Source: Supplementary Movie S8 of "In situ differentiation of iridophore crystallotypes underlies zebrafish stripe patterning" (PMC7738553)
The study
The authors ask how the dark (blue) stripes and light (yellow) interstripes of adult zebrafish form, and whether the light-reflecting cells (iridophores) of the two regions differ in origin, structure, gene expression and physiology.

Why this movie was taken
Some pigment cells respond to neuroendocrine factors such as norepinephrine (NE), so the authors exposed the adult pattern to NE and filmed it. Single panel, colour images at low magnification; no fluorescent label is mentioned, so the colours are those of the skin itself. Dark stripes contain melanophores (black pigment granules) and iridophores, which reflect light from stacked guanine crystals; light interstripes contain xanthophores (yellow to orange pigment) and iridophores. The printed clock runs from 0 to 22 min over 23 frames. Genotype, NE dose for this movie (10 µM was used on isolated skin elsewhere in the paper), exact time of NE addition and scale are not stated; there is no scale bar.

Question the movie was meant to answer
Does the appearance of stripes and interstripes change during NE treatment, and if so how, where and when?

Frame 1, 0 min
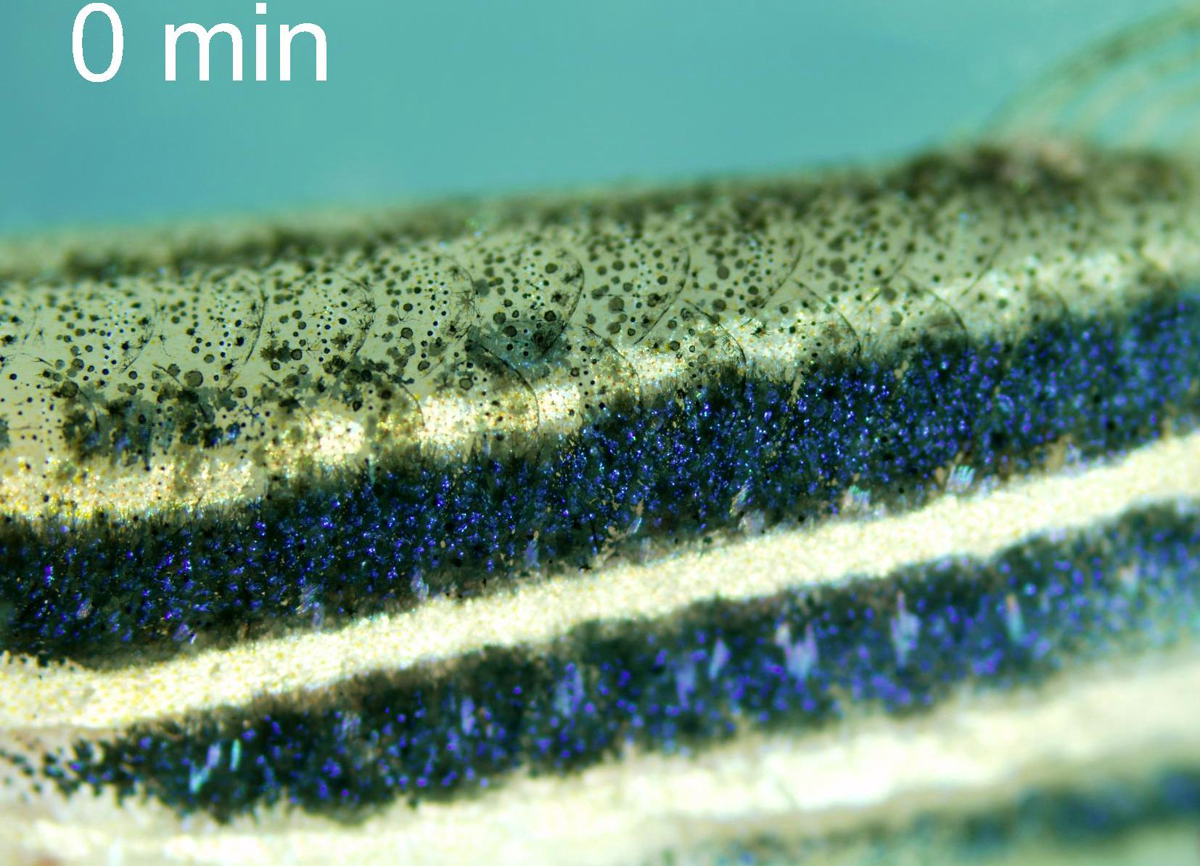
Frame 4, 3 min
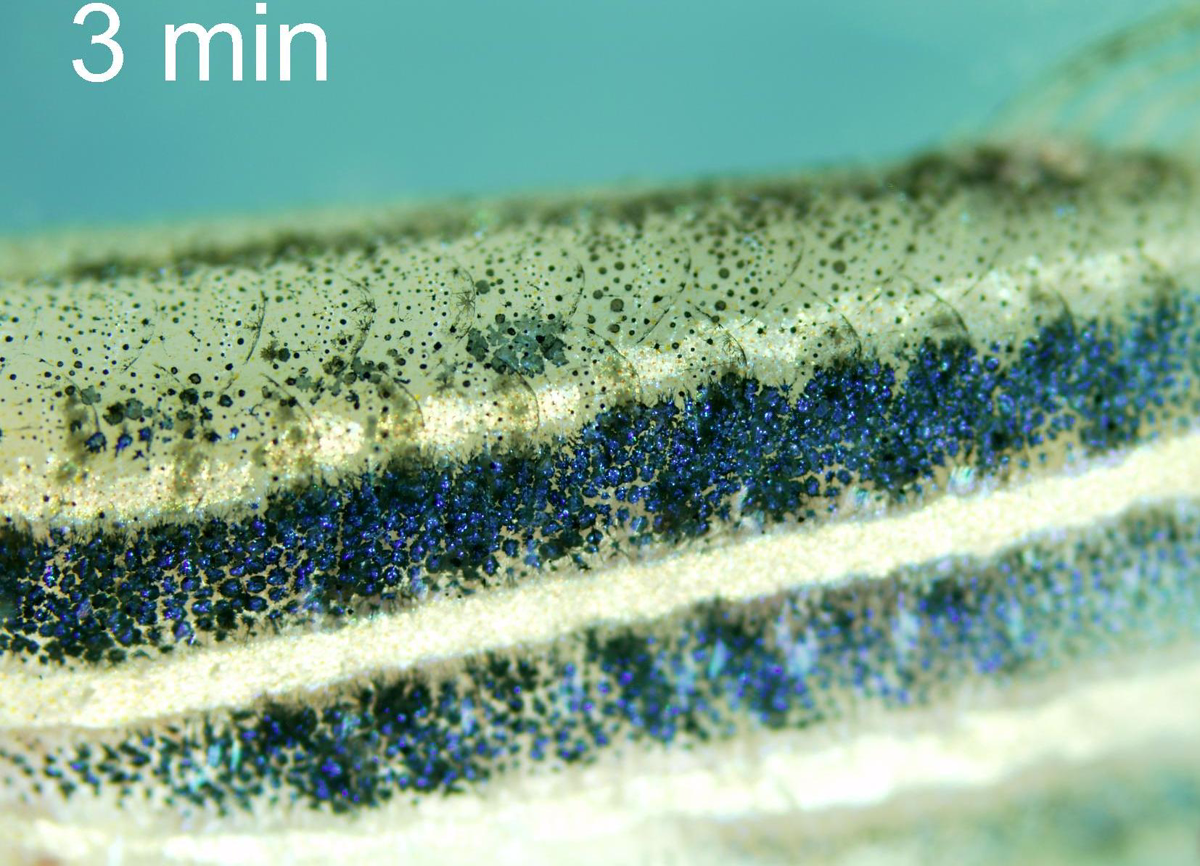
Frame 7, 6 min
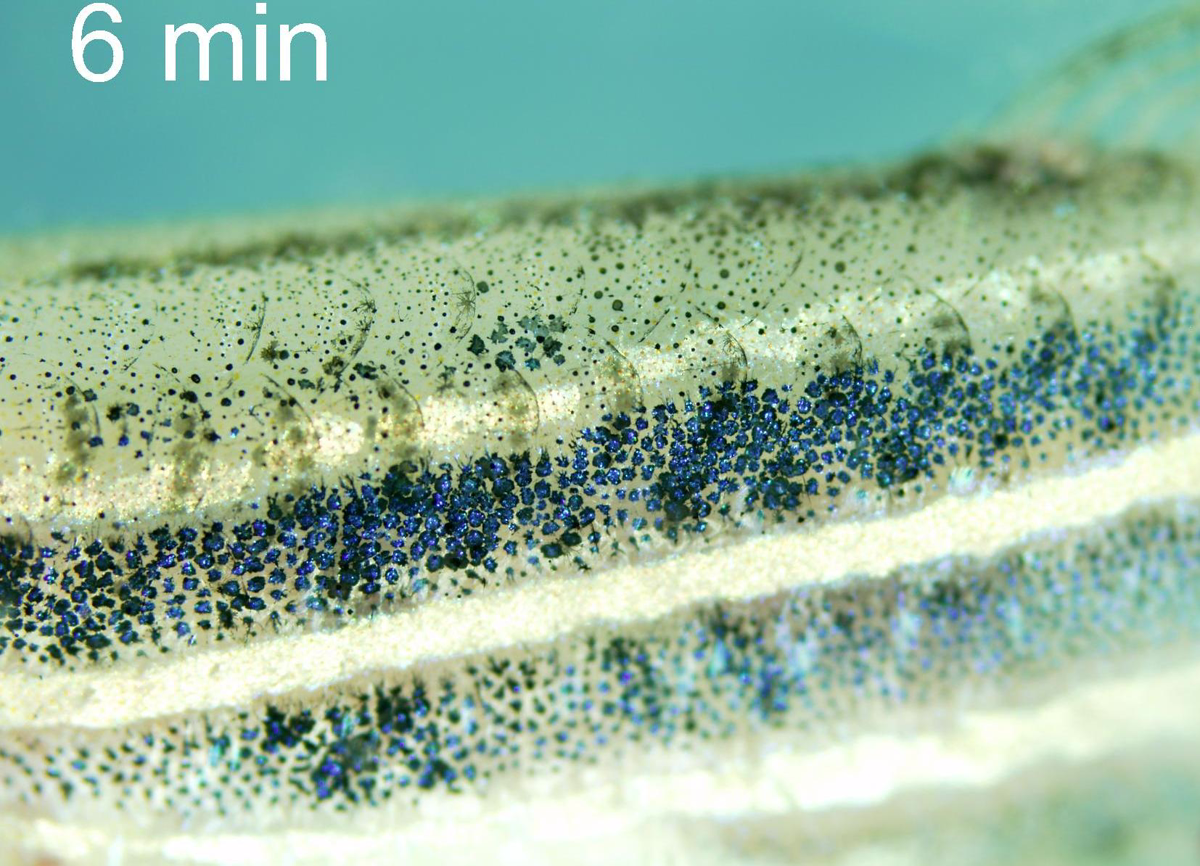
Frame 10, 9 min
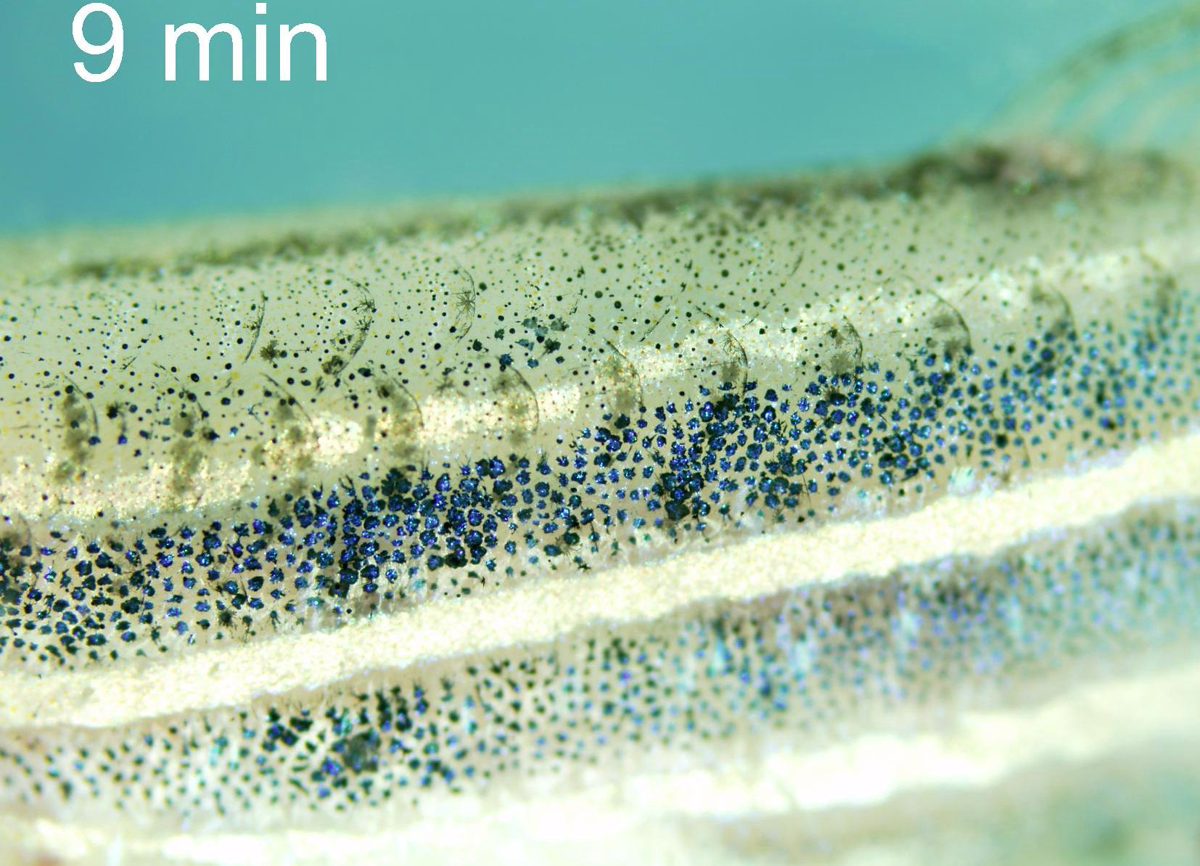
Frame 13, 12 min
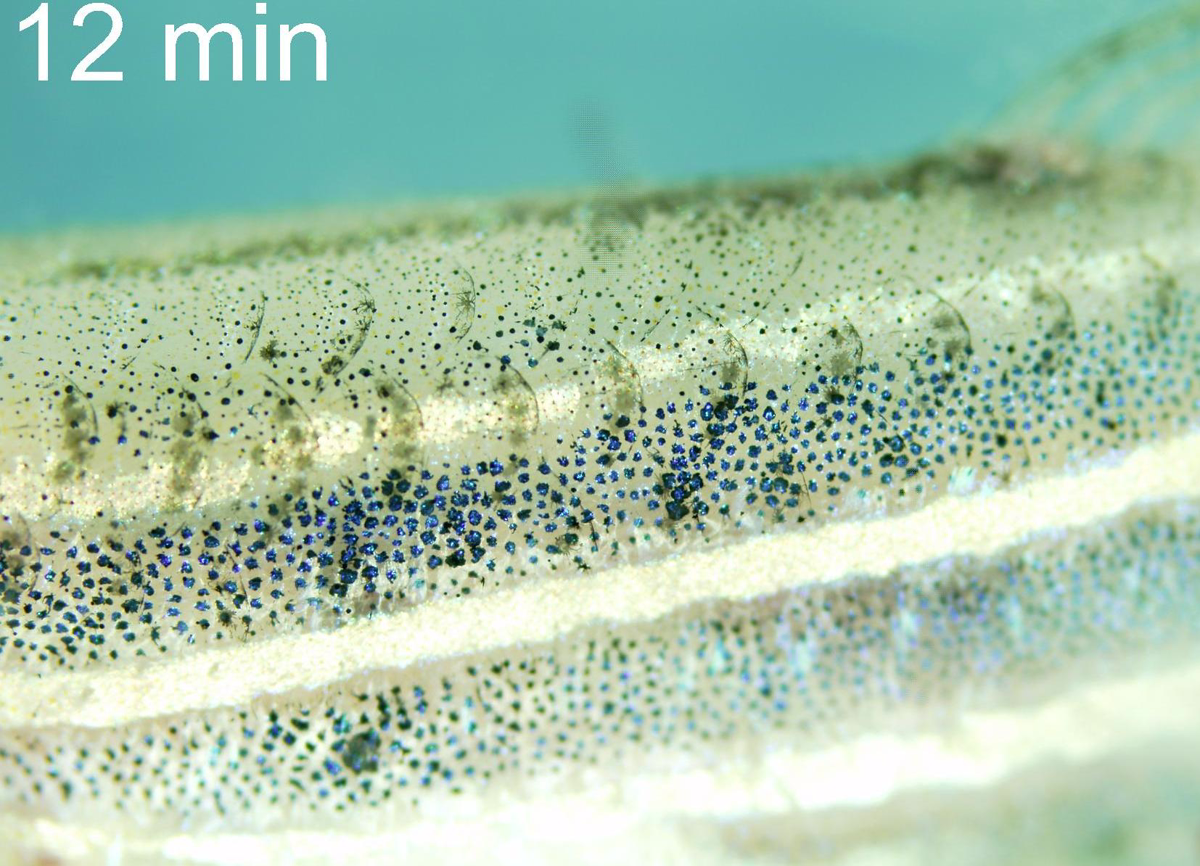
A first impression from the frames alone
Some stripe iridophores shift to longer wavelengths before their melanin backing is lost. Frames: in the first four minutes several elongated lower-stripe reflectors go from violet to cyan, and glints whose surroundings are still dark gain green relative to red. Later, when much more melanin leaves, hue changes less. Knowledge: NE can change crystal tilt and spacing in isolated zebrafish scales. Inference: the optical change in the iridophore is quick and largely over while melanosomes are still moving, so there may be two clocks in one tissue. A rise in overall image brightness and the thinning melanin remain confounds.

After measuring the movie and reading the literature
Blue reflectors turn greener while pigment remains dark
In one zebrafish given norepinephrine, about three quarters of the tiny blue reflecting spots measured over still-dark skin turned greener within three minutes, but the colour change then continued through the film rather than finishing early.

What cannot be tested comes first: this is one fish in one film, with unknown NE time, display-processed colour and no vehicle or melanin-free control. No other movie of the paper uses NE; S7, opened, is greyscale development.

In adult zebrafish stripes, blue reflecting iridophores lie above black melanophores. Norepinephrine gathers melanin into clumps and is reported to shift stripe iridophores from about 450 to 570 nm (source Fig. 5e). The first reader proposed that the iridophore change comes first and is largely finished while melanin is still moving.

The early shift is there. Frames are aligned and water brightens only about 1% by frame 4. Among glints in still-dark skin, 195 of 256 gain green relative to blue by frame 4 even when all their red is counted as leakage from bare skin, in 25 of 28 separate blocks. Sixty-one do not. Dark pixels between glints, in the same skin, gain in only 92 of 219. The choice of frame for picking glints does not create the effect.

Much of the visible turn is ordinary mixing. Of five elongated lower-stripe reflectors, one gains 35 grey levels of green with no red gain while its surround gains 87 of red; one has a small excess, and three have none. For pooled glints, hue reaches half its change before melanin clears (4.9 against 6.7 min), but a null locked to clearing predicts 4.5 min.

The claim of early completion fails. Over melanin clumps that stay dark to the last frame, 16 of 265 shifting clumps were half done by 3 min and 119 by 10 min; 25 were 80% done by 6 min, and 22 of 322 went the other way. Median hue half-time is 7.6-9.7 min, against 7.3-7.8 min for surrounding melanin. In the strictest version the difference spans zero, so hue is not shown to lag. A small head start remains possible: hue changes fastest in the first minute and leads the null in frames 2-5. Late values over shrinking clumps also carry more leakage.

Colour change, dark surround and timing are seen; that iridophores themselves cause it is inferred, and crystal tilting is untested here. The nearest paper opened, PMC11161791, shows dynein-driven tilting over about 4-7 min in isolated scales. Only the relative timing in intact skin is left as new, and it is not settled.

Verdict: a real early shift, already reported as an effect; 'largely over early' is not supported.

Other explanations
1. Additive whitening: constant blue glint plus light from bare skin. FOR: for pooled glints hue half-time (median 4.9 min) leads clearing (6.7), but a null in which each pixel moves in step with local clearing gives 4.5, and only 43% of 770 glints beat it; elongated A2, C, D fit mixing. This null uses each pixel's own end colour, so it tests timing, not whether iridophores change. AGAINST: 195 of 256 still-dark glints rise after leak correction while dark pixels do not; A1. Probably the main contributor to the visible turn in clearing areas (85%), not a full account of still-dark glints (15%).
2. Melanin thinning beneath each glint while the ring stays dark. FOR: iridophores lie over melanophores (Fig. 3a). AGAINST: leak-corrected rise. 15-20%; cannot be excluded without a melanin-free fish.
3. Two clocks, fast iridophore and slow melanosome. FOR: in places <10% cleared, ln(G/B) rises 0.09-0.14/min in the first minute, then 0.05-0.07/min; at 3 min clumps have 13-21% of hue shift with 4-7% of clearing; 25 of 265 clumps were 80% done by 6 min. AGAINST: rate stays 0.04-0.07/min to frame 8 (only 46-52 intervals in frames 6-8); half-times coincide or hue lags; 249 of 265 clumps not half done by 3 min. 7% as stated; a mere head start about 30%.
4. Gain, drift, focus, veil: <5%.
5. Selection of blue glints on frame 1: effect remains on other selections. <10% as sole cause.

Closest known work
Nearest opened: PMC11161791 (PNAS 2024): isolated zebrafish scales in 10 µM NE go indigo to yellow over several minutes; 6 of 10 scales went red at 4 min then yellow at 7 min; crystal tilt 13° to 34° and spacing 120 to 165 nm; dynein-driven; blue/red ratio time courses; low cAMP and dynein also proposed for melanosomes. Same: NE, minutes-scale change intrinsic to iridophores. Differs: isolated-scale iridophores, with larger crystals than skin iridophores. What is left as new: only the relative timing of hue and melanin in one intact skin, which the passages read do not give.
PMC7738553 (source; opened): same shift in stripe iridophores, endpoint only.
PMC9630599 (coral trout blue spots) and PMC4366488 (chameleon active lattice tuning): search summaries only, not opened.

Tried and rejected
Raw hue half-times earlier than clearing in 73-79% of glints would have supported two clocks; rejected because a clearing-locked null gives the same lead.
Matched-clearing hue bins vary with time and selection; not relied on.
A low-clearing rate falling to near zero after frame 7 mixed uncleared with cleared sites; restricted to <10% cleared it leaves 5-6 late intervals, too few to judge. So an early slowing cannot be excluded there.
Dark-to-frame-11 set (n 14-21) was mostly non-blue points and was discarded; it showed no rise (p=1.0).
Dorsal melanophores as control: initial blue too low for ratios; replaced by matched dark stripe pixels, which are also dim (linear B x1000 about 4-6).
Residual leak-corrected clumps gave a hue-minus-clearing lag of +0.6 min with an interval of -0.7 to 1.4, so a true lag is not established.

